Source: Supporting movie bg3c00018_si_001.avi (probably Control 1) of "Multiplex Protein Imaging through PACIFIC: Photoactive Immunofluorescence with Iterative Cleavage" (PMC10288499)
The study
The authors develop an iterative antibody-staining method with photocleavable dyes. They combine it with live-cell tracking of U87 human glioblastoma cells to ask whether EGFR-PI3K-AKT pathway proteins are involved in cell motility, using the inhibitors erlotinib (EGFR), AZD8055 (described as an AKT inhibitor) and LY2584702 (p70S6K).

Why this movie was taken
It is probably one of two control recordings, without drug, for comparison with the treated dishes. Cells in a 35 mm dish were filmed every 2 min for 16 h in an incubator (EzScope 101). Single panel: cells appear grey to white on black; no fluorescent marker is described. White circles and coloured lines are overlays, evidently from TrackMate, the tracking software used; the lines are trajectories, already drawn in full in the first frame. The meaning of the line colours is not stated. No clock or scale bar is visible.

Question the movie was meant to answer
How do individual U87 cells move over 16 h, how far and how directly, and how much do they differ from one another?

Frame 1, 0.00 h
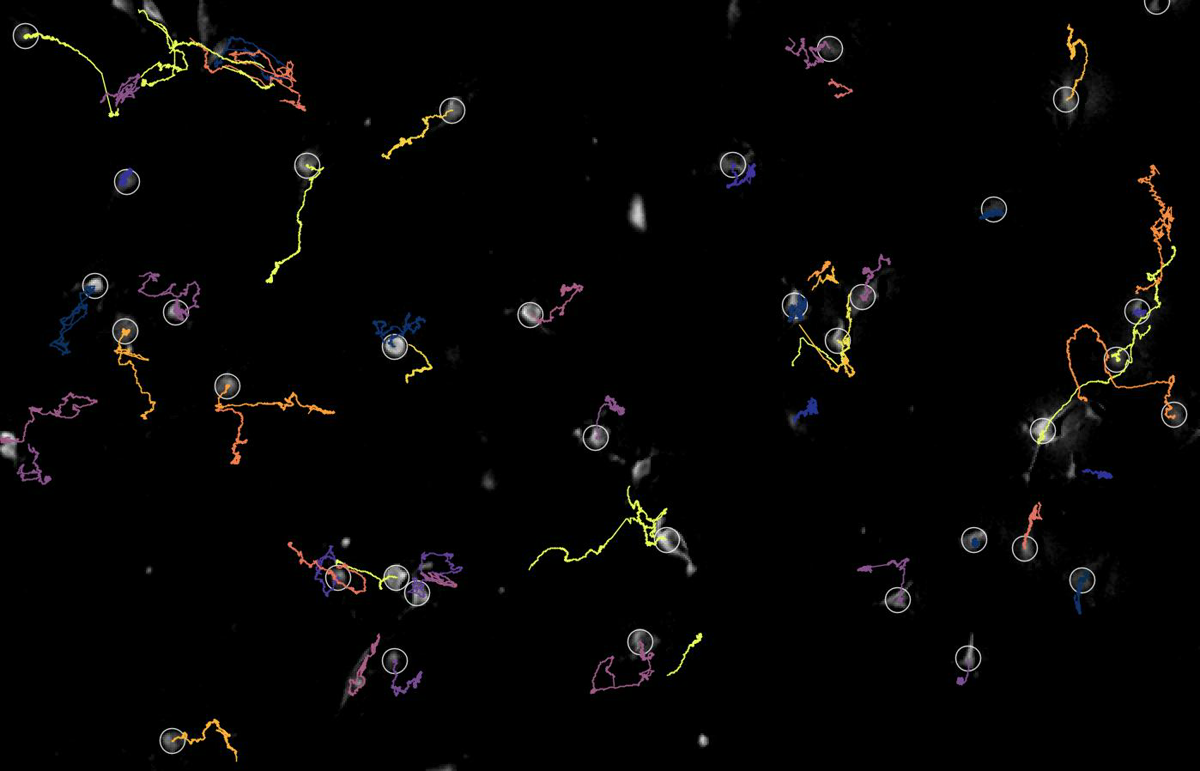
U87 glioblastoma cells are scattered sparsely over the dish, so each can crawl largely on its own, with only a few close neighbours. In other work, such cells move mesenchymally: actin polymerisation pushes a protrusion forward, integrin adhesions grip the substrate, and myosin contraction pulls the rear along. EGFR feeds this machinery through PI3K, whose lipid product PIP3 helps activate Rac and AKT. U87 cells lack functional PTEN, the phosphatase that removes PIP3, so PI3K signalling can stay high with little growth factor. Assuming this is the undrugged control, it sets the baseline motility for comparison with the inhibitors.

At the start, the cells already differ in shape. Many show as compact bright bodies, probably rounded or thick, while a few are drawn out into spindles or spread with faint, veil-like margins. Without a label, thin lamellae may be invisible, so compactness alone does not prove poor attachment.

The pre-drawn paths forecast the 16 h rather than record past movement. Some stay in tight knots, suggesting cells that repeatedly re-polarise or barely move; others run long and fairly straight, suggesting a stable front. Several paths have no circled cell now, so they probably begin later, through entry, division or re-detection.

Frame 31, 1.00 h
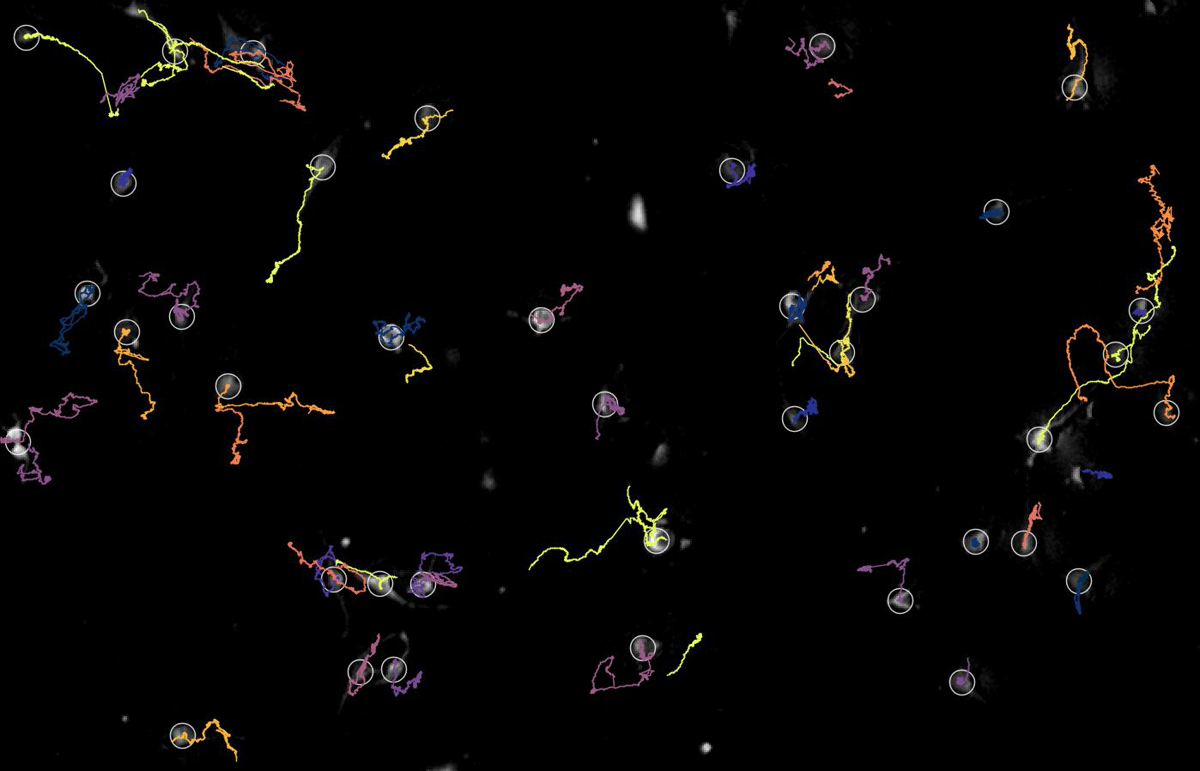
Motility over this first hour is uneven and episodic, and most cells shift by no more than about one body width. One central cell stays nearly still for about 20 minutes, then glides toward the upper knot of its path with faint material ahead of its body, probably a thin protrusion gaining traction through new adhesions. Its neighbour below draws in a long process within about half an hour and becomes compact, leaving a small bright spot beside it. That fits rear adhesions releasing under myosin tension; the spot could be the retracting tip or a fragment left behind.

The cell destined for a long downward run in the upper left first moves sideways, so its lasting front is probably not yet set. Others, such as the cell starting the T-shaped path, scarcely move.

Several newly circled cells, including the bright one at the left edge and the lower-left spindle, were already present, so these late track starts reflect detection rather than division.

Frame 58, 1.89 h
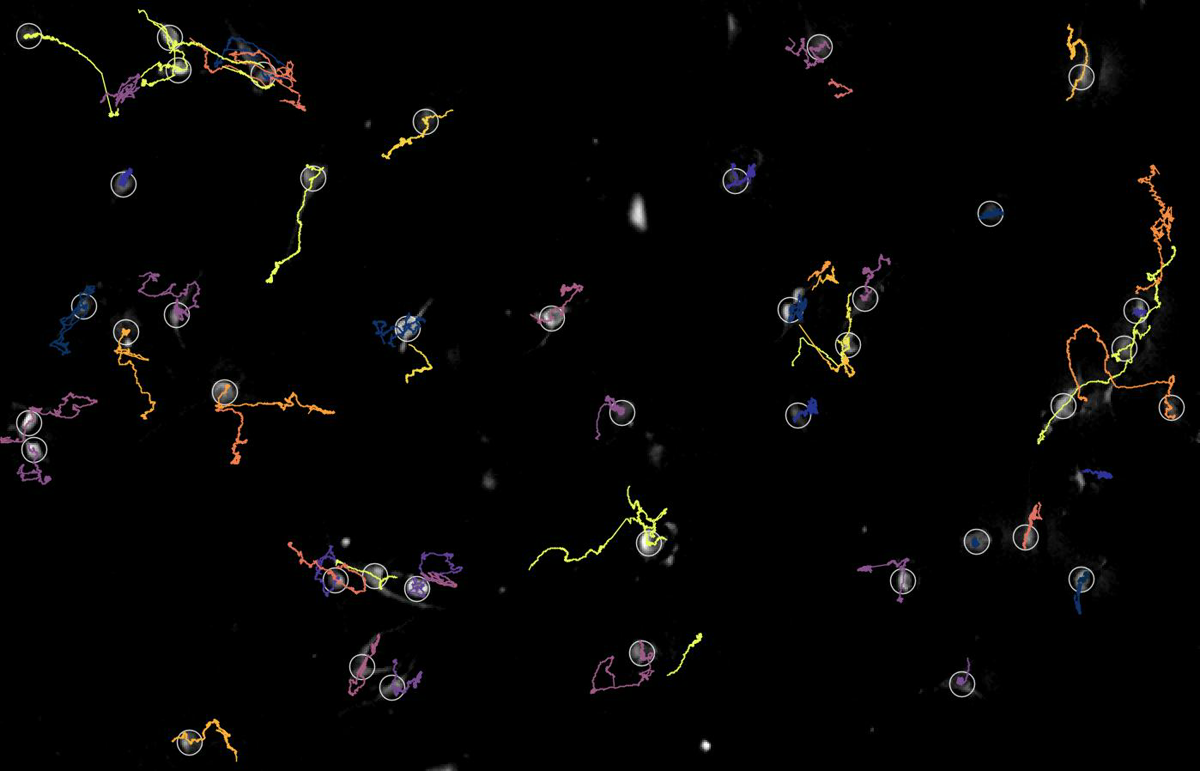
Some cells now turn polarity into directed crawling. On the right, the bright cell with a pale veil on one side creeps at first, then speeds up after about 1.3 h and stretches toward the upper right. That fits a protrusion gaining adhesion before contraction draws the body after it. The upper-left cell bound for the long downward run extends a process behind it, which disappears by about 1.5 h, and its body then sits at the start of the descent. Rear release probably helped set its direction.

At the left edge, a compact, bright, two-lobed body resolves into two cells about one body width apart, sharing a track colour. This may be the end of a division, although two touching cells separating would look similar. Another cell crawls in from the upper edge at about 1.3 h and closes on a neighbour, so entry explains at least one late track. Several others barely move.

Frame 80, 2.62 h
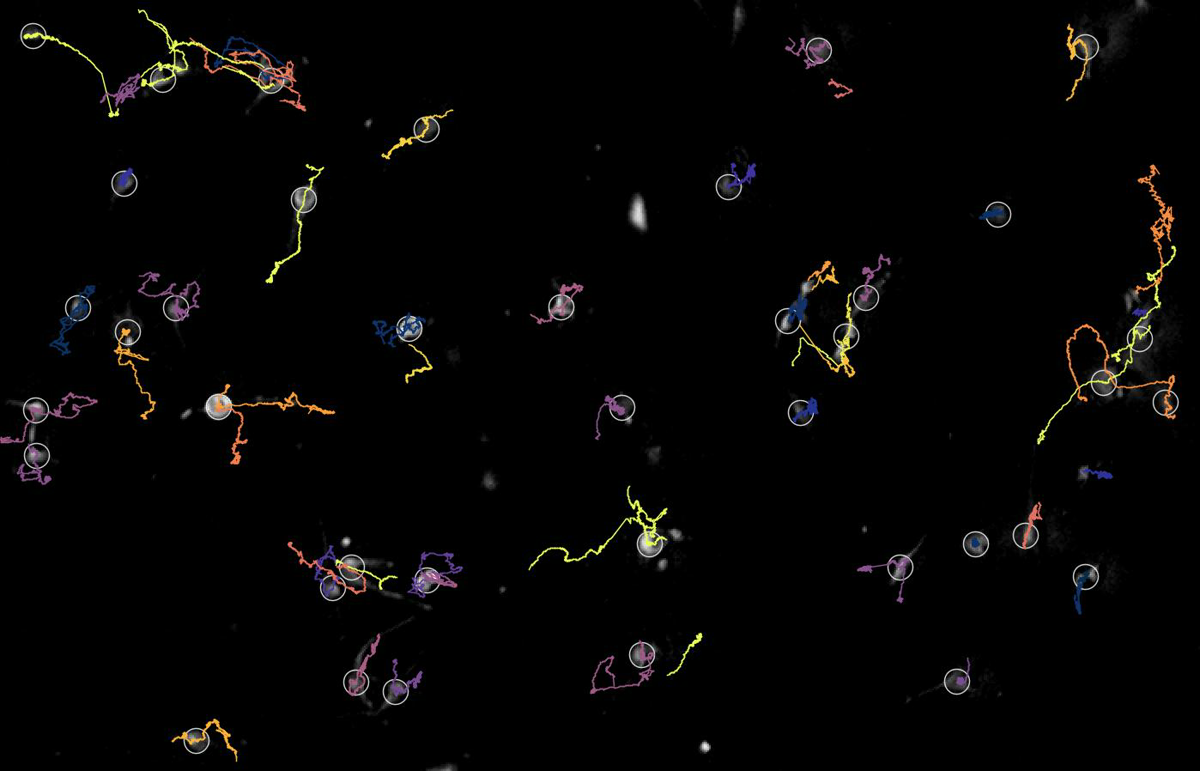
The cell at the T-shaped path is probably entering mitosis. It is broad and faint until about 2.1 h, narrows by 2.2 h into a bright spindle with a long process, then rounds up by 2.4 h. The thin strand it leaves shortens to an isolated remnant, while the body stays round and bright to 2.6 h. In other dividing cells, CDK1 activity dismantles focal adhesions, and cortical contraction and osmotic pressure round the cell, leaving retraction fibres (PMC9106588). Its pre-drawn path forks here, as expected if two daughters later leave separately, but no division is visible yet; a failed detachment or dying cell could also round up.

Elsewhere, the upper-left cell starts its descent, mostly after 2.4 h, and the right-hand veiled cell keeps heading up and right, so both hold their polarity. The left-edge pair moves further apart with a thick strand stretched between the two bodies from about 2.4 h. That fits sister cells re-spreading on a persisting bridge better than two strangers parting. The central blunt-bodied cell withdraws its long process by 2.3 h without travelling, showing that retraction alone does not produce migration.

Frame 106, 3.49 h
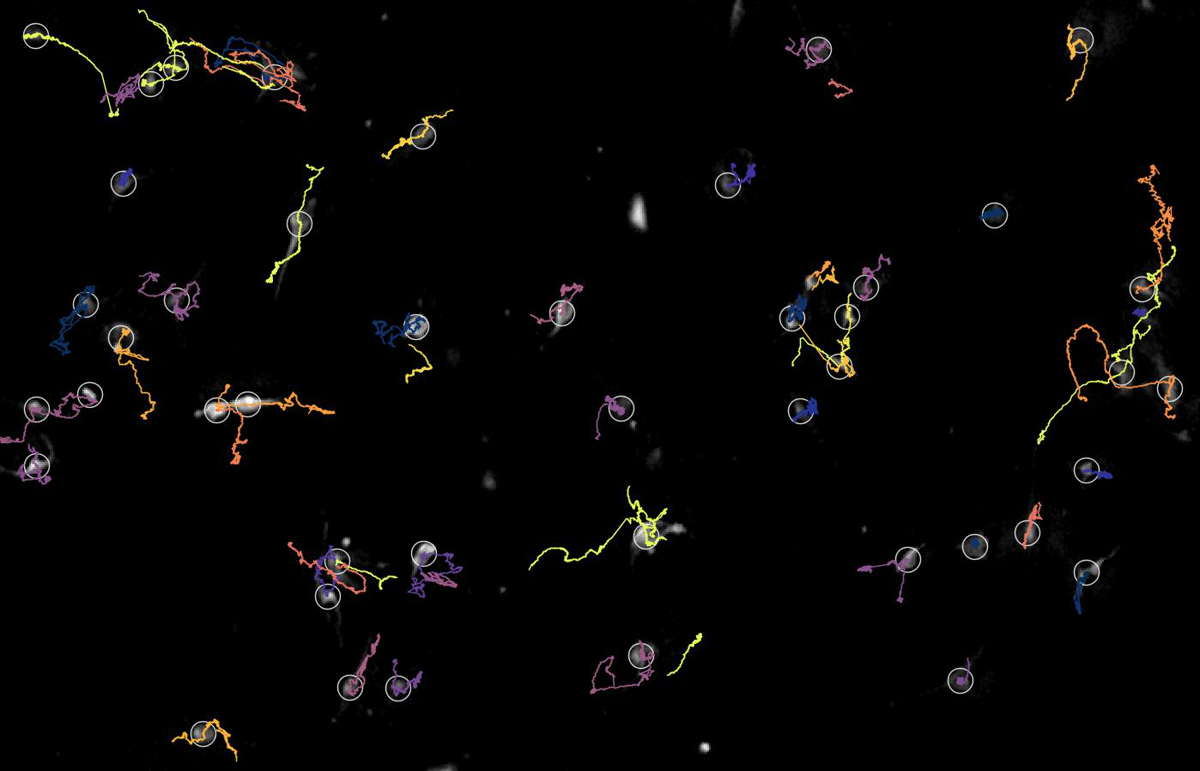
The rounded cell at the T-shaped path completes division, or very nearly so, which supports the earlier mitosis reading over a dying or detached cell. It stays round to about 2.7 h, lengthens toward its stranded remnant by 2.8 to 2.9 h, then becomes two-lobed and resolves into two bright bodies by about 3.35 h. An actomyosin ring probably pinched it in two. The daughters pull apart in opposite directions along the same line and flatten into tapered shapes, one reaching toward the remnant. In other cells, retraction fibres help orient the spindle and guide re-spreading, which would fit this axis. A thin bridge may still join them.

The upper-left descending cell briefly shows a trailing process at 2.9 h, then a long one ahead of it, and its body follows slowly: a stable front now leads.

Near the upper-left corner, the cell that crawled in from the edge and the neighbour it had met become separately visible again by 2.8 h. Two bodies were already distinct there before they merged at about 2 h, so this is touching cells parting, not a division.

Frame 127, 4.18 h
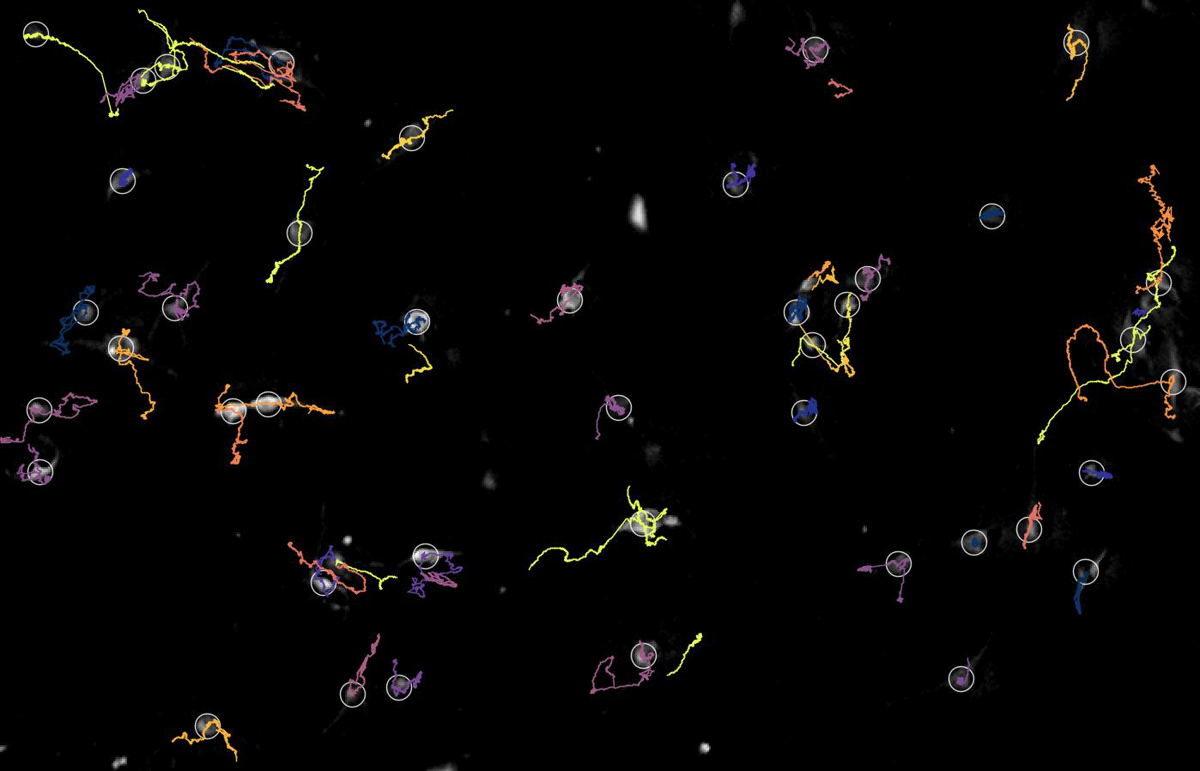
A body that is not crawling drifts through the dish. A bright two-lobed object appears suddenly beside the left-edge pair at 3.49 h, where nothing was visible two minutes before, and runs almost straight to the lower edge by 4.18 h. It covers over ten body widths while most crawling cells cover one or less, so fluid is probably carrying it or it is settling. A poorly attached mitotic cell, a dying cell or debris could look like this. It is not one of the left-edge pair: both of those cells hold their places throughout, and the lower one keeps a curved process, so their reading as re-spreading daughters stands.

The T-path daughters stay close and both shift toward the right-hand arm. The right one keeps a long process ahead, while the left one draws away from the remnant, so their initial separation in opposite directions has not continued. A surviving bridge or shared guidance might explain this.

The lower cell of the right-central group glides steadily up and left, and the lower cell beside the right-hand veil advances upward by about one body width. The upper-left descender barely progresses, so even its directed run has slow phases.

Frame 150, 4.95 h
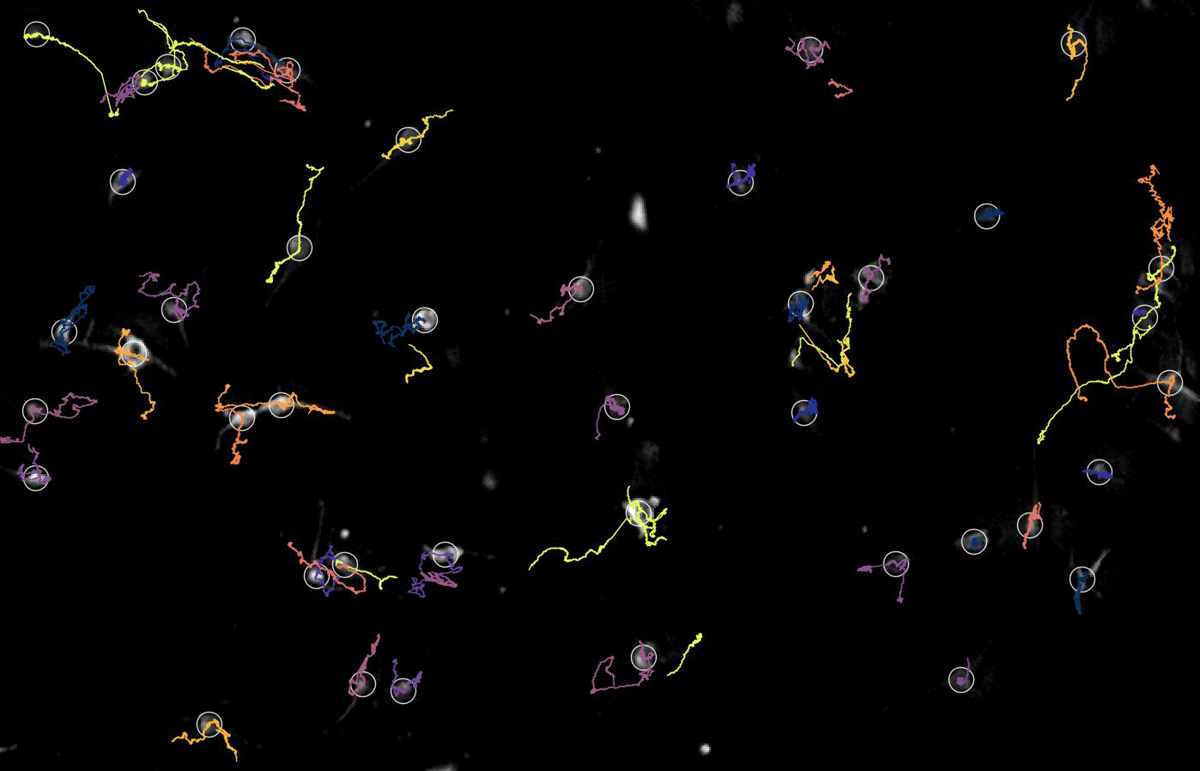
A second cell is probably entering mitosis, beside the left-hand group. It stretches long arms to both sides by about 4.6 h, then its body brightens and rounds into a compact ring by 4.8 to 4.95 h while the arms stay anchored. Rising cortical tension would gather the body like this before the arms release. Its forked path fits a coming division, but contraction without division remains possible.

The T-path daughters now seem to be choosing separate fronts. The left one grows a curved process toward the downward arm from about 4.6 h and shifts slightly that way, while the right one keeps its process pointing outward. Shared guidance therefore looks less likely than it did.

In the upper-left group, one body resolves into two, and one moves more than a body width away; separation or division could explain this. Two right-central tracks stop around 4.8 h, but faint material persists there, so lost detection is likelier than death.

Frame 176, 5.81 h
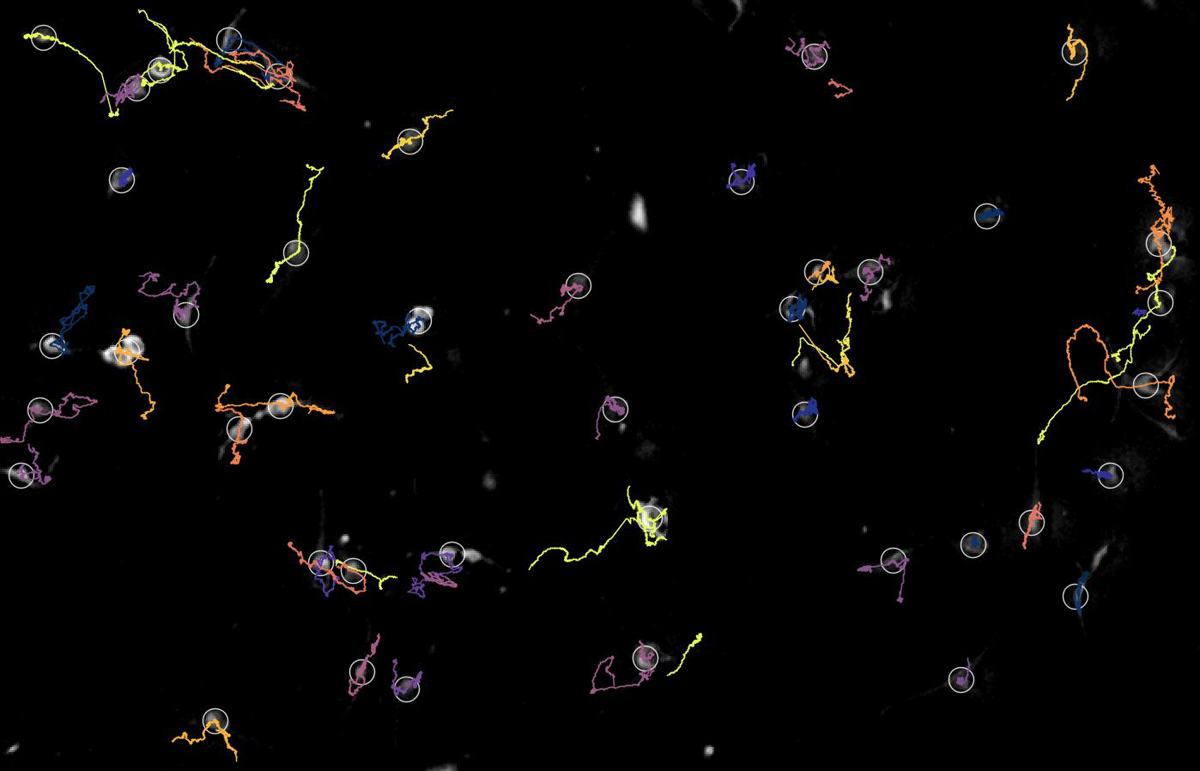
The cell beside the left-hand group appears to be dividing, which supports the earlier mitosis reading. Its anchored arms withdraw by 5.4 h, leaving an isolated remnant on one side. The body then stays round to about 5.7 h and becomes two-lobed by 5.81 h along the former arm axis. Cytokinesis probably explains the lobes, though blebbing is not excluded until two bodies separate.

Two more cells look mitotic. Left of centre, a smooth ball that stayed round to 5.74 h bulges into two lobes by 5.81 h. In the upper-left group, one of a touching pair gathers into a bright ring from about 5.55 h. Several cells rounding within an hour fits a growing, undrugged population.

The left T-path daughter creeps down its own arm while its sister hardly moves. A beaded strand still links them, perhaps an unresolved cytokinetic bridge, although overlapping processes could look similar.

Crawling continues elsewhere: two cells on the right advance upward, while the neighbour below turns inward. A bright body crosses many body widths downward between 5.4 and 5.7 h, so fluid probably carries it.

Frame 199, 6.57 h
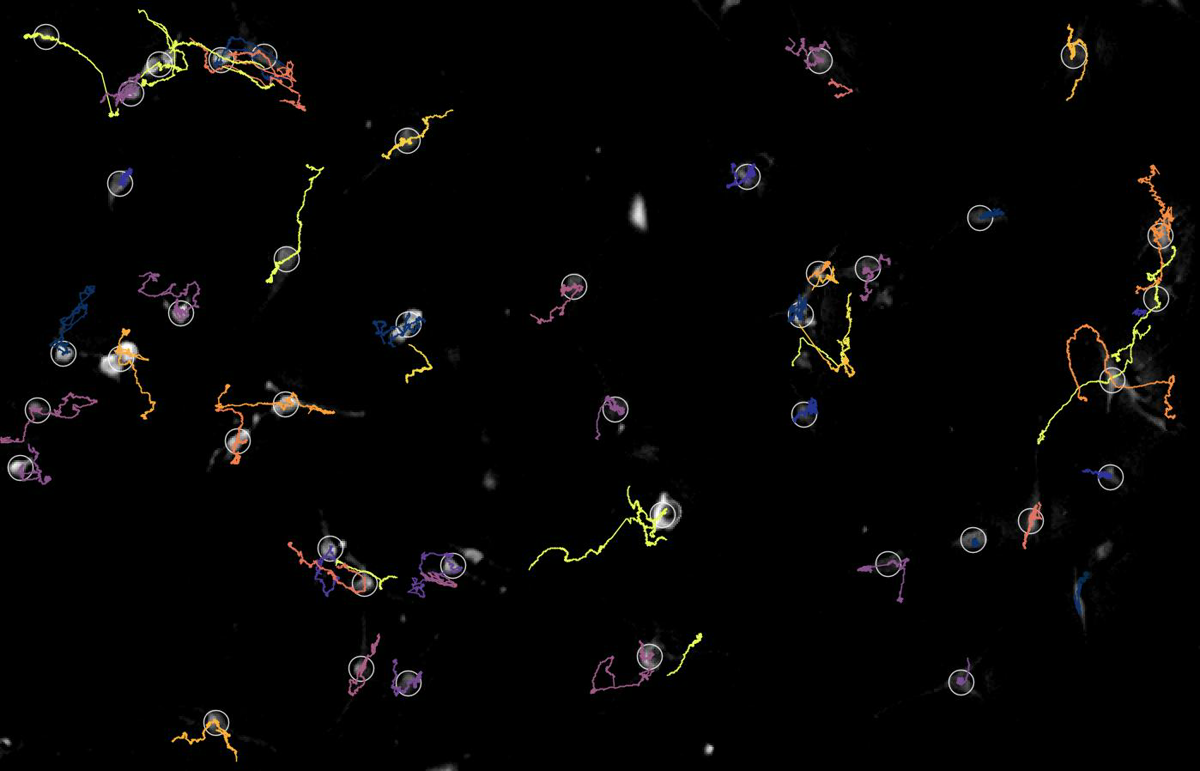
The T-path daughters are reducing their last link. The beaded strand between them stays thick to about 6.4 h, then thins by 6.5 h to a single bead held by faint threads, which are still there at 6.57 h, roughly 3 h after the mother split. Each sister now shows processes pointing away from the other. Abscission beside a midbody, which typically takes an hour or more after furrowing in other cells, would fit, but overlapping processes withdrawing could look similar.

The rounded cell in the left-hand group is slower. Its bright lobes stay in contact and shift around one another without re-spreading, so two daughters slow to attach or violent blebbing both remain possible. The two-lobed cell left of centre lengthens in the same way without separating.

The ring-shaped cell in the upper-left group stays round and bright to about 6.3 h, then lengthens and dims by 6.5 h, as expected of a cell leaving mitosis and re-gripping. Above the lower-central cell, another body gathers into a clean bright ring by 6.57 h, a further probable mitotic entry.

On the right, the inward-turning cell glides steadily inward by just over a body width.

